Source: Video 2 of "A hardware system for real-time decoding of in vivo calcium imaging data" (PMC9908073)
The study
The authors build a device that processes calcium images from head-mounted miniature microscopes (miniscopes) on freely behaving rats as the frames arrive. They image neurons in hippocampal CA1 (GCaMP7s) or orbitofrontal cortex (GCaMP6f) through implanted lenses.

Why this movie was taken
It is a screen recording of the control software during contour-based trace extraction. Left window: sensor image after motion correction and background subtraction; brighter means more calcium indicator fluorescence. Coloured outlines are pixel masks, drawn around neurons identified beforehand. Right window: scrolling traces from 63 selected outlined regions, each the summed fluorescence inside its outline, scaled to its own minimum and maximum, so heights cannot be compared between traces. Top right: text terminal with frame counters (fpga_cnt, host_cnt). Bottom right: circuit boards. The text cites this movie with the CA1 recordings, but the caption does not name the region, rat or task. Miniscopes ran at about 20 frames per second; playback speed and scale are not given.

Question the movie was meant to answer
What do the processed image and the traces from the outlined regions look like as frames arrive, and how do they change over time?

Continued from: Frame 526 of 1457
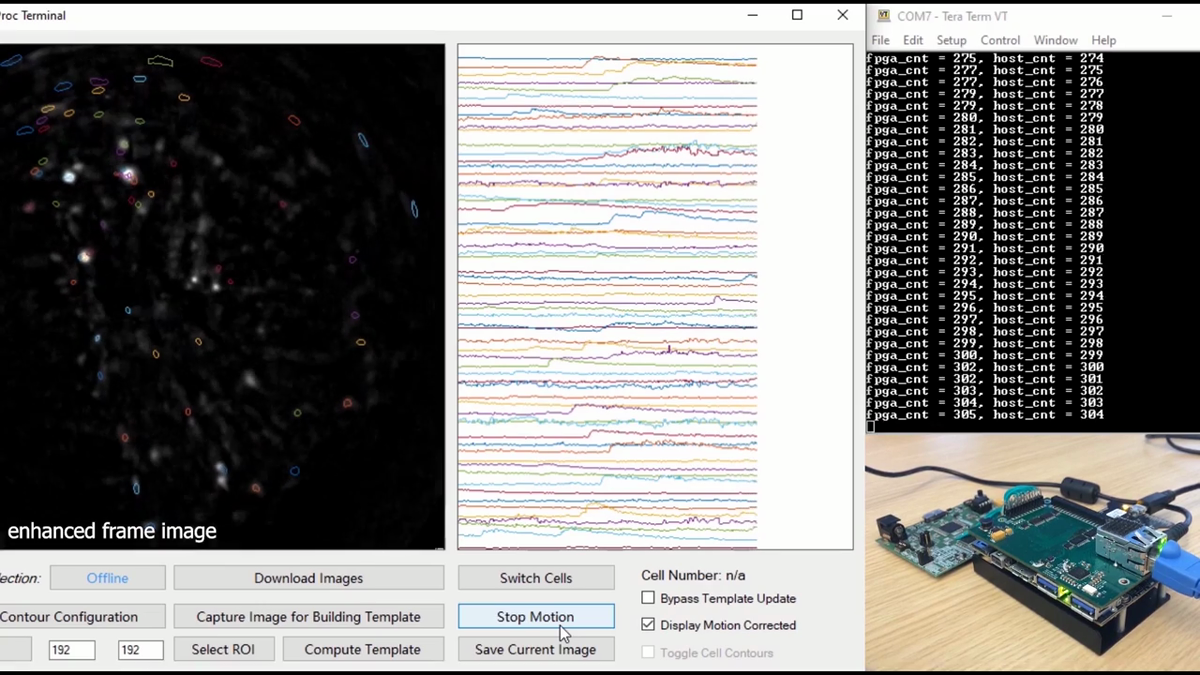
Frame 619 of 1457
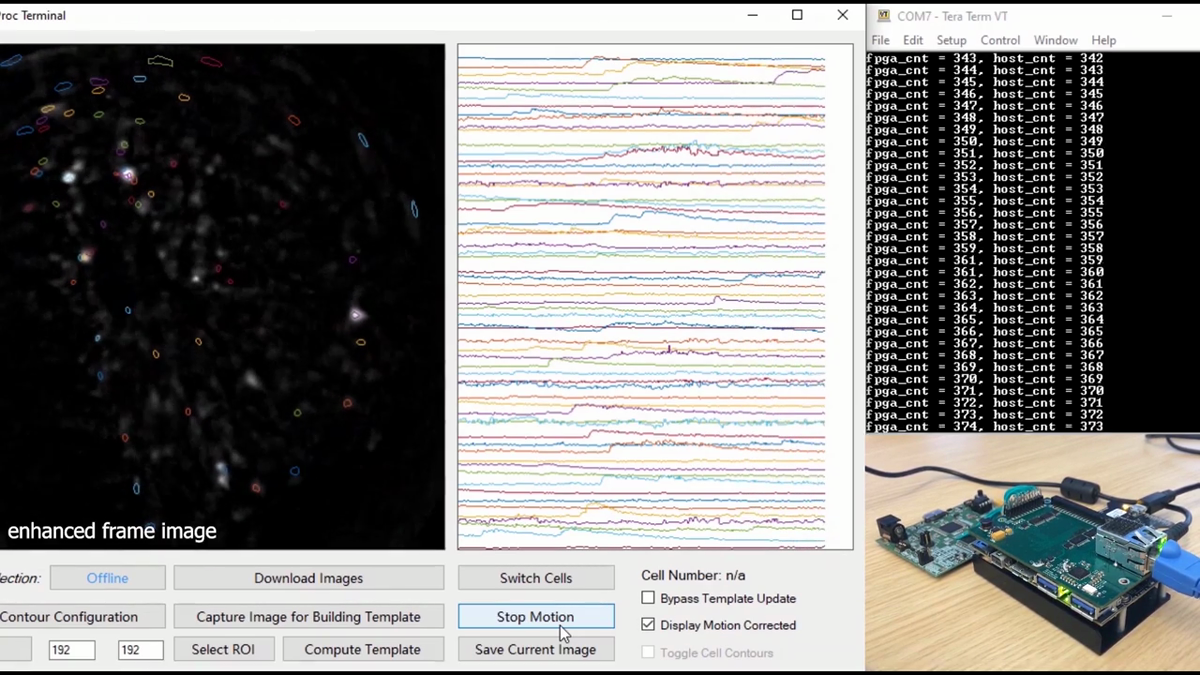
A neuron across the field from the bright pair begins a strong new calcium event. Over 69 counted frames (305 to 374, about 3.5 seconds at 20 per second), this outlined cell goes from dim to among the brightest in view, about four times its earlier level, and stays lit. A previously flat trace near the top of the stack follows the same course: it climbs for somewhat under a second, levels off, then steps up again about 1.5 seconds after the start. The shared timing and matching outline make this a secure cell-trace pair. Two bursts, the second adding calcium before GCaMP had released the first load, would explain the steps.

Another near-top trace that had just risen steps up again early in the interval, and the late-rising mid-stack trace climbs further near its end, so repeated bursts are common in active cells. Others are in the falling phase: the upper-half traces keep sinking and the cell below the bright pair dims by about a fifth, as if its firing has slowed. The unoutlined central spot fades. The bright pair persists at about 18 seconds.

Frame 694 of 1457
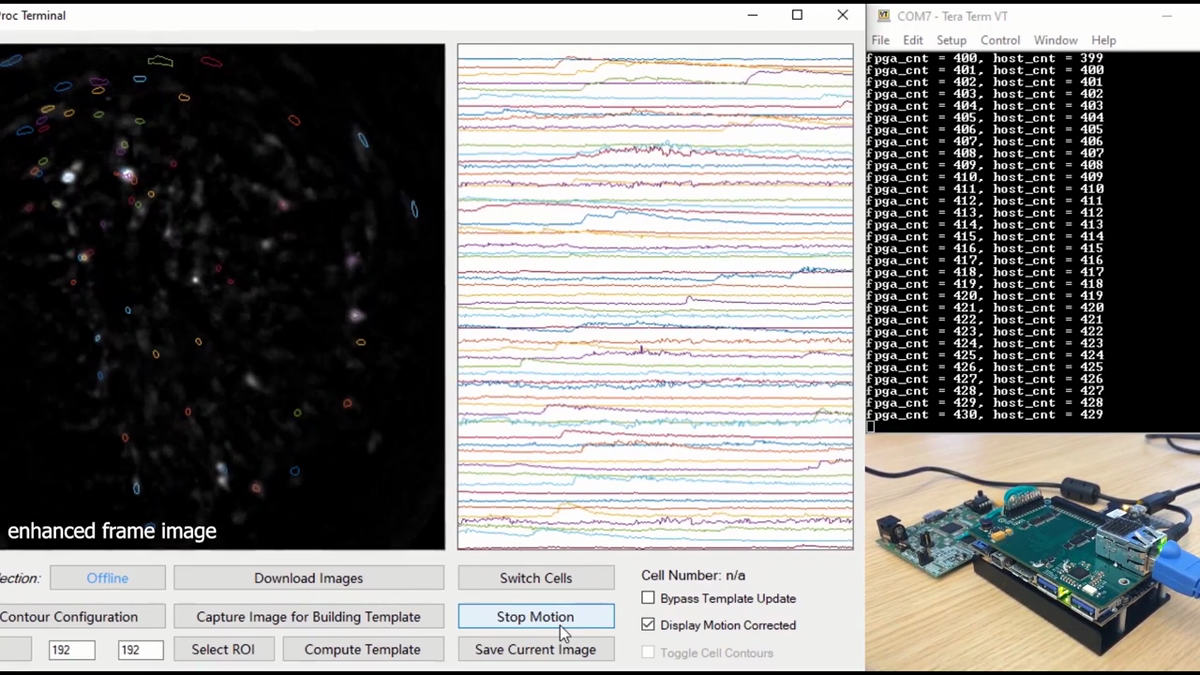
Calcium activity is passing to a new set of neurons as some earlier ones fall quiet. Over 56 counted frames (374 to 430, about 2.8 seconds at 20 per second), two outlined cells across the field from the bright pair brighten, one early and one late, and a third outlined cell just below the pair does so in between. Meanwhile the large cell farther below the pair fades until only about a third of its rise is left. Calcium is probably being cleared there faster than spikes add it, which argues against a fixed high baseline in that cell.

Several traces rise at staggered times and can be matched by their courses. A lower trace that steps up and stays raised follows the first of the cells across the field, a near-top trace that turns up late follows the second, and a lower trace that rises and soon starts to sink follows the cell just below the pair. One mid-stack trace finishes a second step from an already raised level, as a further burst would cause before earlier calcium cleared.

The cell and trace paired last time both decline slowly. The bright pair persists at about 21 seconds, neither member changing by anything like the active cells.

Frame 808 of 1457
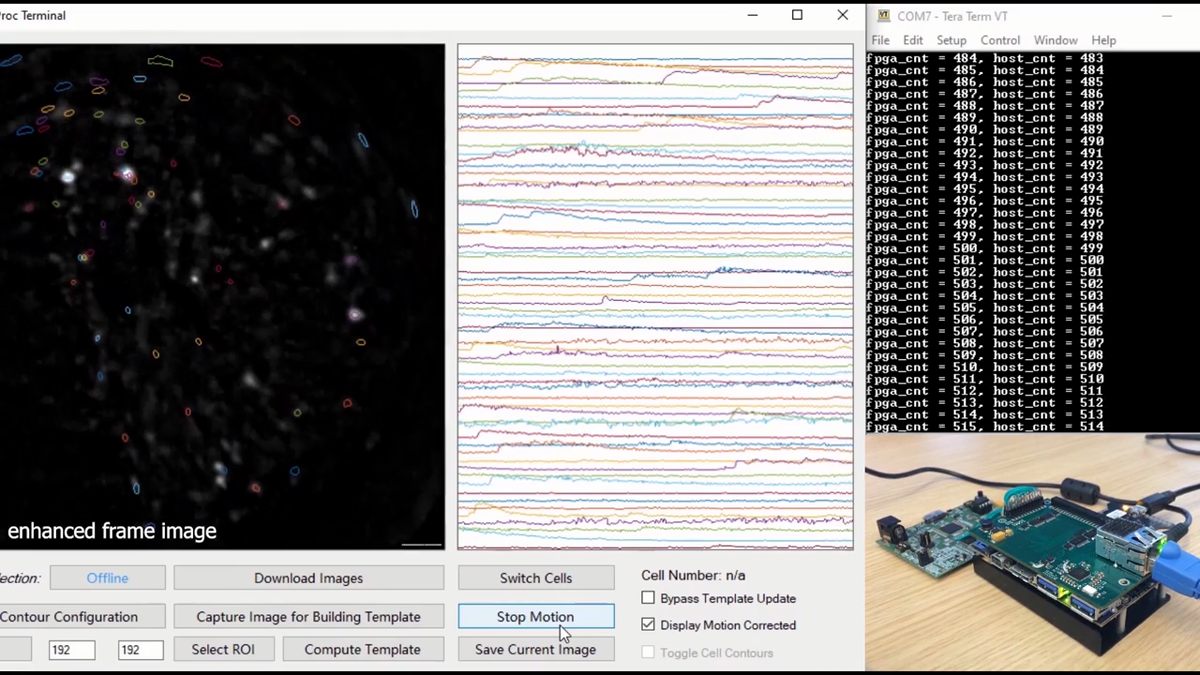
Most active neurons are now losing calcium, with few new events. Over 85 counted frames (430 to 515, about 4.25 seconds at 20 per second), the clearest rise is in a near-top trace that had just begun to turn up, together with its outlined cell across the field. It takes a second step and peaks within half a second, then declines steadily until about half the rise is gone by the end. Two closely spaced bursts followed by clearance would produce this.

The mid-stack trace that rose last time drifts down slowly, and a lower one falls faster, while another stays raised for most of the interval. Different firing after onset, or different clearance, could explain this.

The first cell paired with a near-top trace sinks, then both cell and trace step up again in the last second, about nine seconds after their first rise. A fresh burst in the same neuron explains this, and the agreement strengthens the pairing. The bright pair persists at about 25 seconds with little change. That steadiness beside cells that rise and fall several-fold points more to a high resting signal than to repeated bursts, although saturation could hide small changes in the outlined member.

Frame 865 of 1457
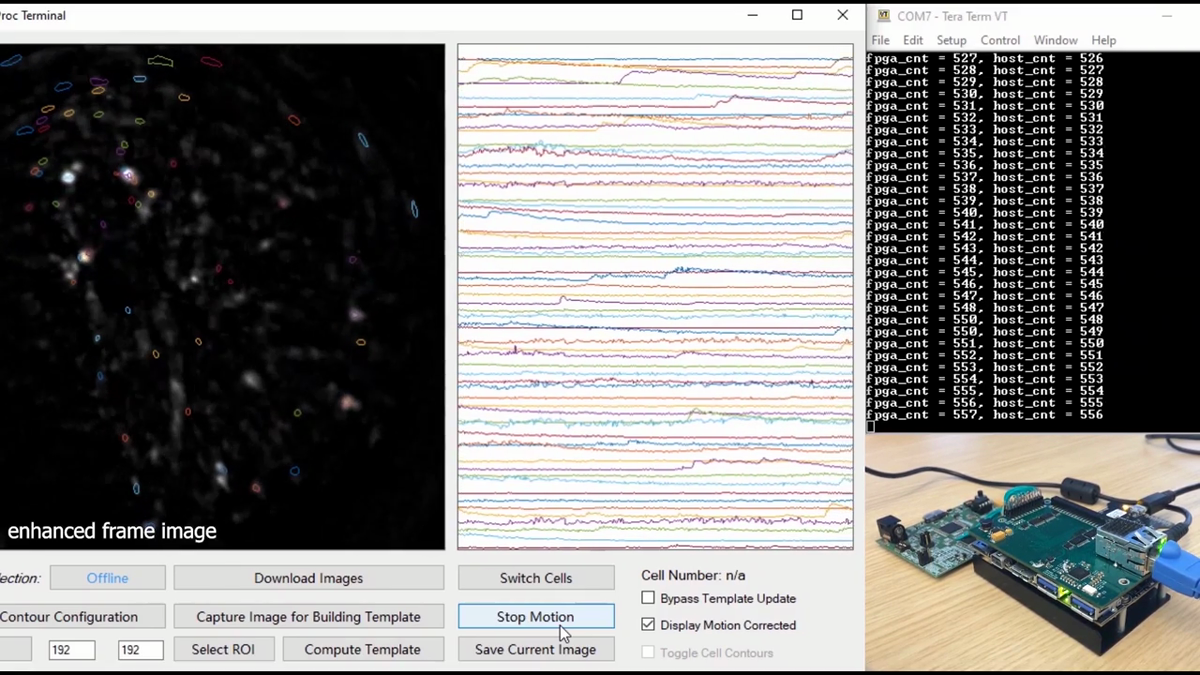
A second near-synchronous wave recruits many neurons. Over 42 counted frames (515 to 557, about 2.1 seconds at 20 per second), at least seven outlined cells in different parts of the field brighten, most within about half a second in the second half of the interval. The strong cell across the field, the cell below the bright pair and several others also rose in the first wave, about 20 seconds earlier. Other first-wave members stay quiet, so part of one group returns rather than the whole field. Shared input on a repeated behaviour, perhaps another pass through the same place, could do this; that is a guess without the rat's position.

The cell below the pair stays faint for more than a second, then brightens within a few frames and remains lit, with its near-top trace. A fresh burst after calcium had largely cleared would explain it, and recovery argues against bleaching. A mid-stack trace that had risen early and slowly sunk turns up at the same time, but its outline belongs to a cell at the opposite end of the field. Streaks in the lower field also strengthen, so neuropil or a slight focus shift probably adds to the rise.

The first cell paired across the field dims modestly. The bright pair is unchanged at about 27 seconds.

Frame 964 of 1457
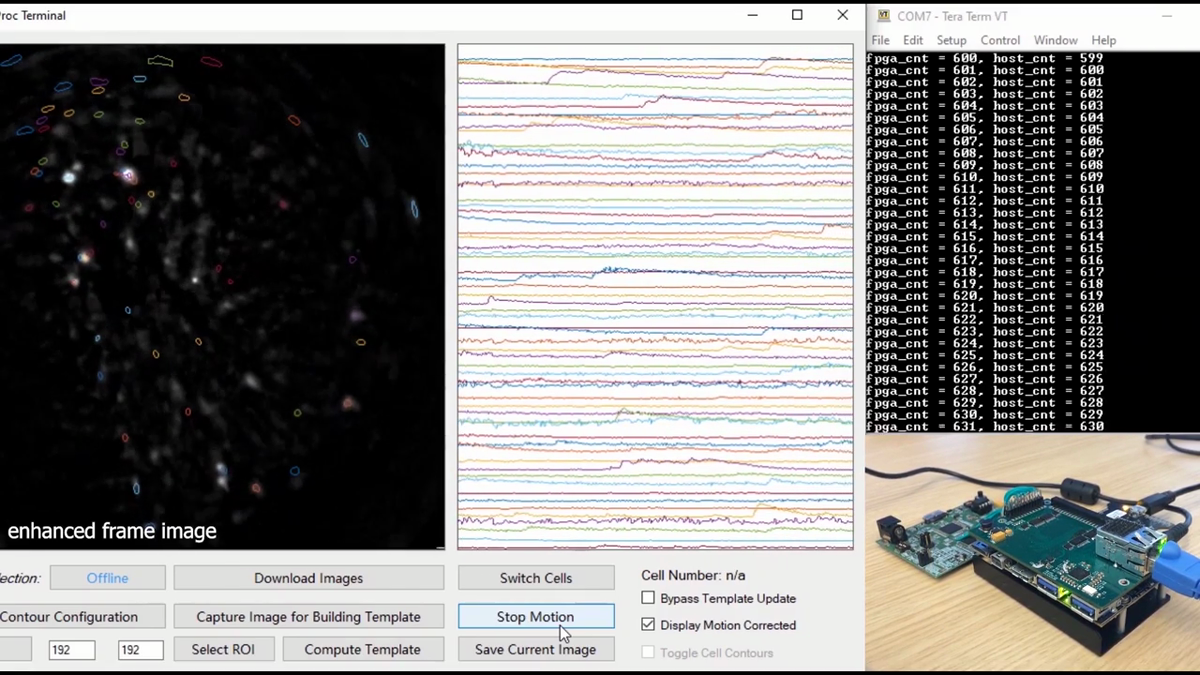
A few more neurons join while those recruited in the second wave mostly decline. Over 74 counted frames (557 to 631, about 3.7 seconds at 20 per second), one upper-half trace, with only a weak rise during that wave, steps up abruptly about two seconds in. Its outlined cell, a little farther down from the cell below the bright pair, doubles in brightness at the same moment. A single strong burst with rapid calcium entry would explain it. A lower light trace keeps edging upward from early on, following an outlined cell at the far margin of the field; repeated spikes adding calcium before GCaMP clears would do this.

The cell below the bright pair is still lit but weaker, and its near-top trace sinks with it. The strong cell across the field loses nearly half its rise, as firing slows and calcium is pumped out.

The lower-field streaks fade as finer streaks strengthen centrally, a broad change better explained by neuropil or slight focus shift than by individual firing. The bright pair persists at about 31 seconds.

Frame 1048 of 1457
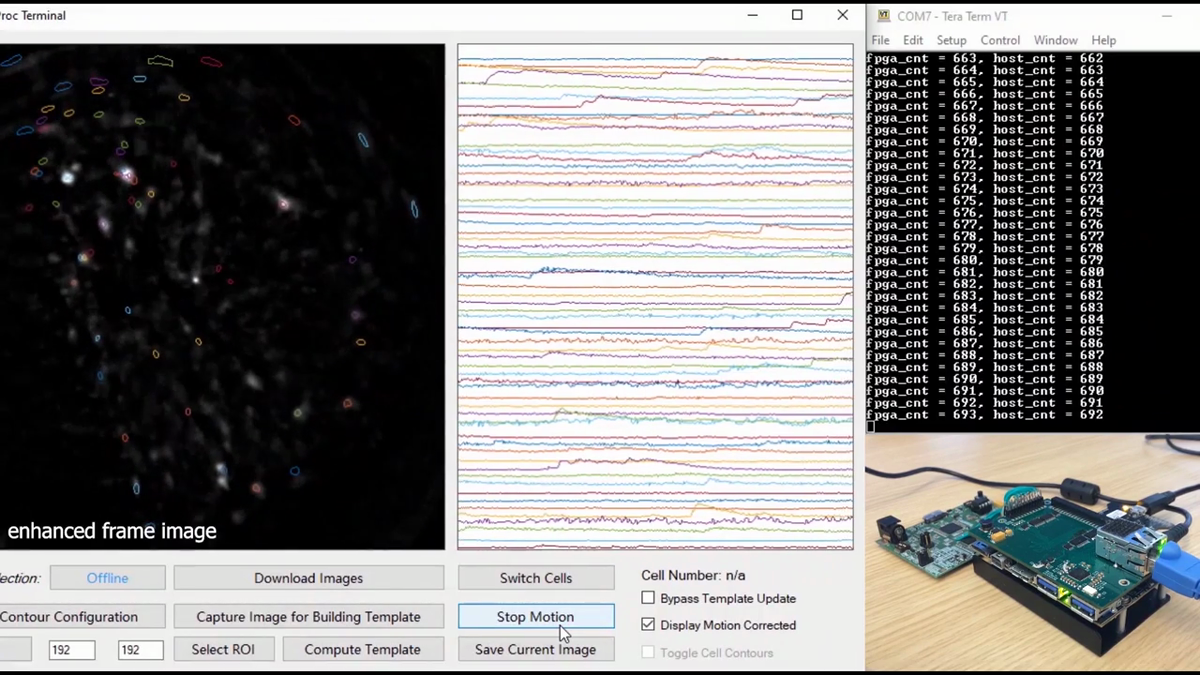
Firing has moved to another small set of neurons while the cells active before lose calcium. Over 62 counted frames (631 to 693, about 3.1 seconds at 20 per second), an outlined cell across the field from the bright pair goes from dim to among the brightest in view, in two steps about a second apart. A near-top trace takes the same two steps. This cell and trace had already risen and sunk together about 11 seconds earlier, so the same neuron is recruited repeatedly. A second burst before GCaMP released the first calcium would explain the double step, and a lower trace from another cell shows the same pattern at almost the same times.

An outlined cell just below the pair also lights up, late in the interval, as its mid-stack trace turns sharply upward. It is the cell that gave the first clear single transient, now rising much higher.

The cell farther below the pair keeps fading, having lost more than half its second rise, as clearance outpaces calcium entry. The abrupt riser from the last note has lost about half its signal gain, so it fits a burst followed by clearance with few further spikes. The bright pair persists at about 34 seconds.

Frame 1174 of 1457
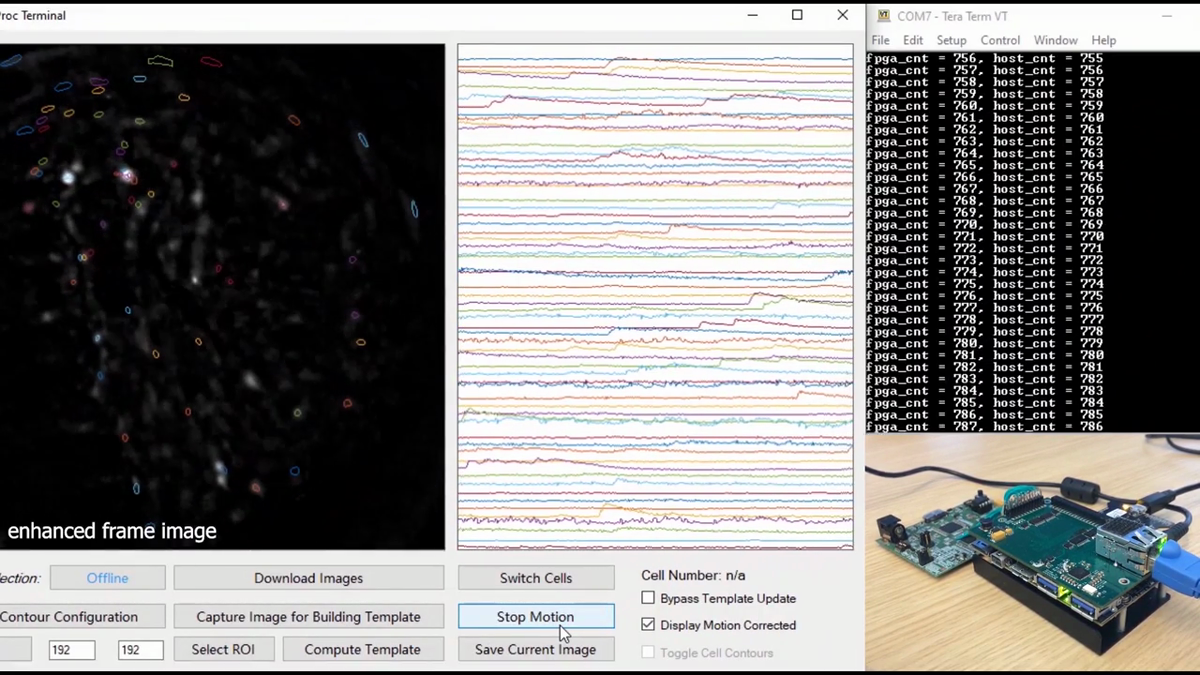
Calcium is now clearing from most recently active neurons, while a few start new events. Over 94 counted frames (693 to 787, about 4.7 seconds at 20 per second), the cell just below the bright pair and its mid-stack trace sink together, losing half the rise in about 1.6 seconds and most of it by the end. Fast calcium entry during a burst, followed by pumping and slow GCaMP unbinding, would give this asymmetry. The trace beneath it climbs more gradually, peaks later and then declines, as spikes spread over time would produce. The outlined cell across the field loses more than half its rise.

The third bright cell of the opening frames, which had faded for most of the recording, brightens again early in this interval, and a neighbouring spot rises with it. Its light trace takes the same step, so that earlier fading was calcium clearance and not bleaching.

A lower trace steps up about two seconds in and slowly sinks; a noisier mid-stack trace, from a cell at the field's margin, climbs only in the last second or two. The edge cell near the pair brightens at the very end, and its upper-half trace steps up at the same moment. The bright pair persists at about 39 seconds.

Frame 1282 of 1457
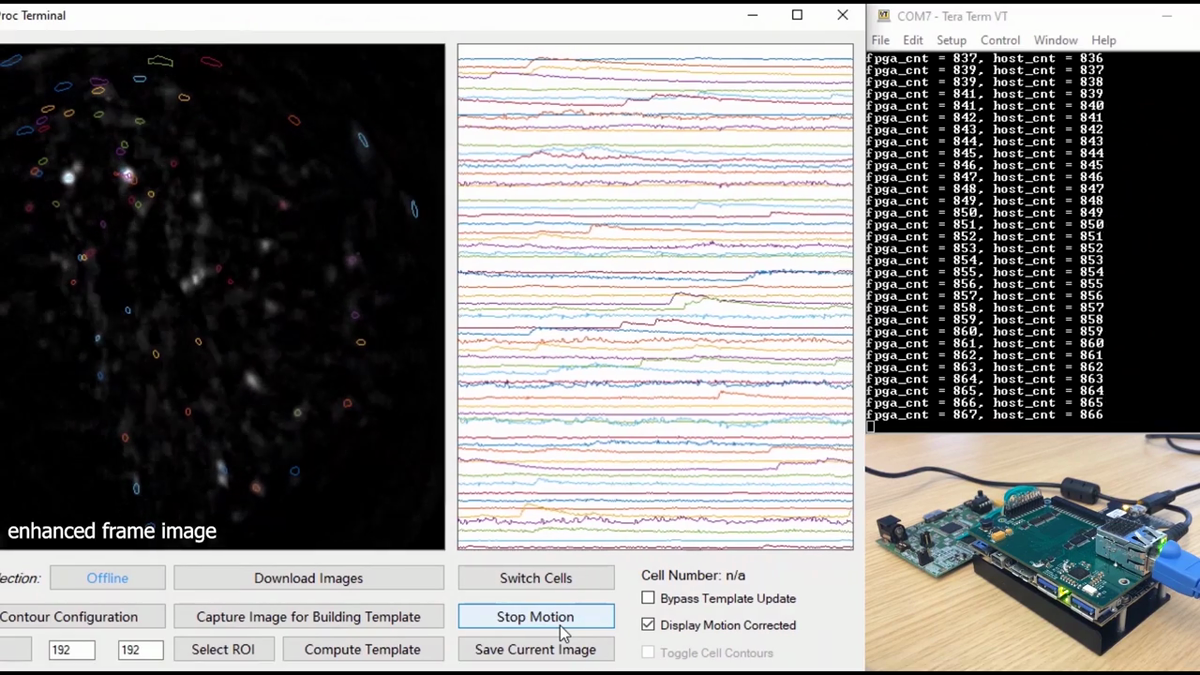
A few neurons begin new events while most recently active ones clear calcium. Over 80 counted frames (787 to 867, about 4 seconds at 20 per second), the edge cell near the bright pair, raised at the very start, loses most of its rise, as its upper-half trace does. A trace low in the stack follows within half a second of the start and stays raised for about three seconds, stepping higher twice more; its outlined cell across the field brightens in the same steps, as a series of bursts would produce. The noisy mid-stack trace that was climbing reaches a plateau and holds, so spiking there probably continues, replacing calcium as it is removed. A near-top trace steps up modestly only late.

The mid-stack pair that peaked earlier keeps sinking, and the lower trace that had stepped up also falls, consistent with calcium clearance.

In the image, a central spot broadens along neighbouring streaks at the end, which suggests brief movement or a focus shift. The bright pair does not weaken and persists at about 43 seconds, so this is not a population-wide silence.

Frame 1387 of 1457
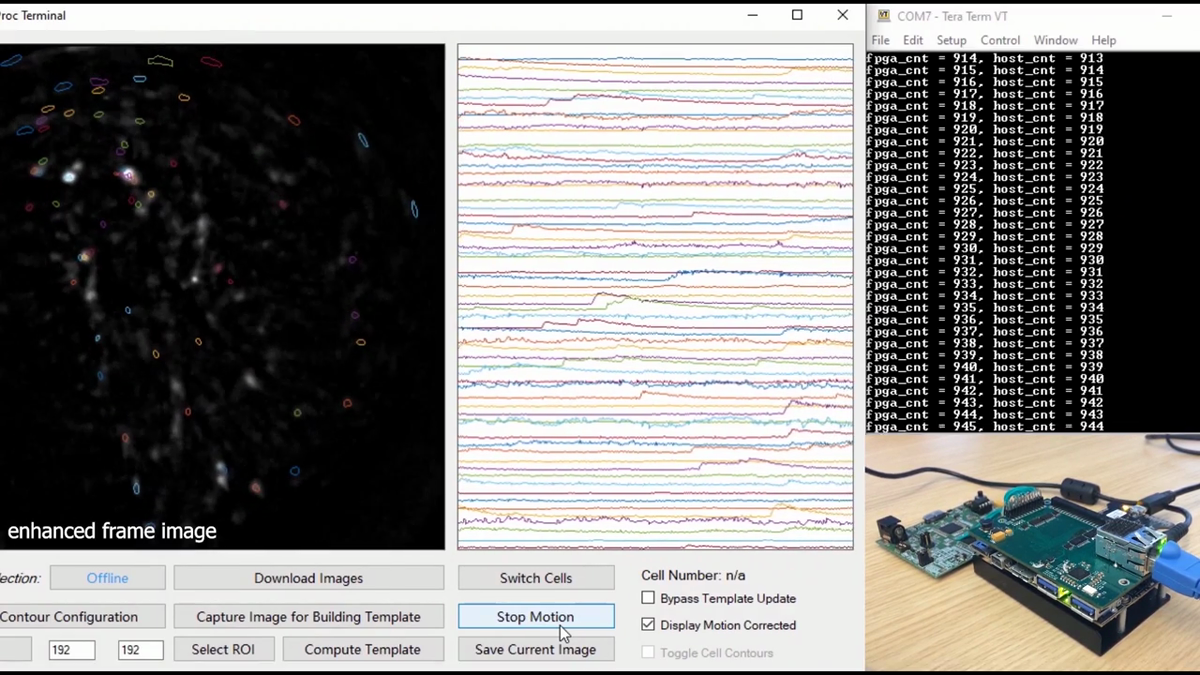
A third near-synchronous wave sweeps through the recorded cells. The interval covers 78 counted frames (867 to 945, about 3.9 seconds at 20 per second). About half a second in, some nine outlined cells brighten within roughly 0.6 seconds, and their traces turn up from the top to the lower third of the stack. The cell below the bright pair is in all three waves, as are several weaker risers; two strong lower traces were in the first wave but not the second. The waves are about 20 and 17 seconds apart. Shared excitatory input tied to something the rat repeats, such as a run or a visited place, could recruit an overlapping group each time, but no behaviour is shown.

One lower trace jumps sharply, then loses nearly half its rise within three seconds, as a burst followed by calcium clearance would produce; others climb more gently or hold, and a cell near the field's edge climbs further a second later. Most traces stay flat. The bright pair is steady through the wave, so illumination or large movement is not the cause, though streaks change too and slight refocusing could add to the weaker rises.

The noisy mid-stack trace holds before sagging slightly, while the low trace raised earlier falls. The bright pair persists at about 47 seconds.

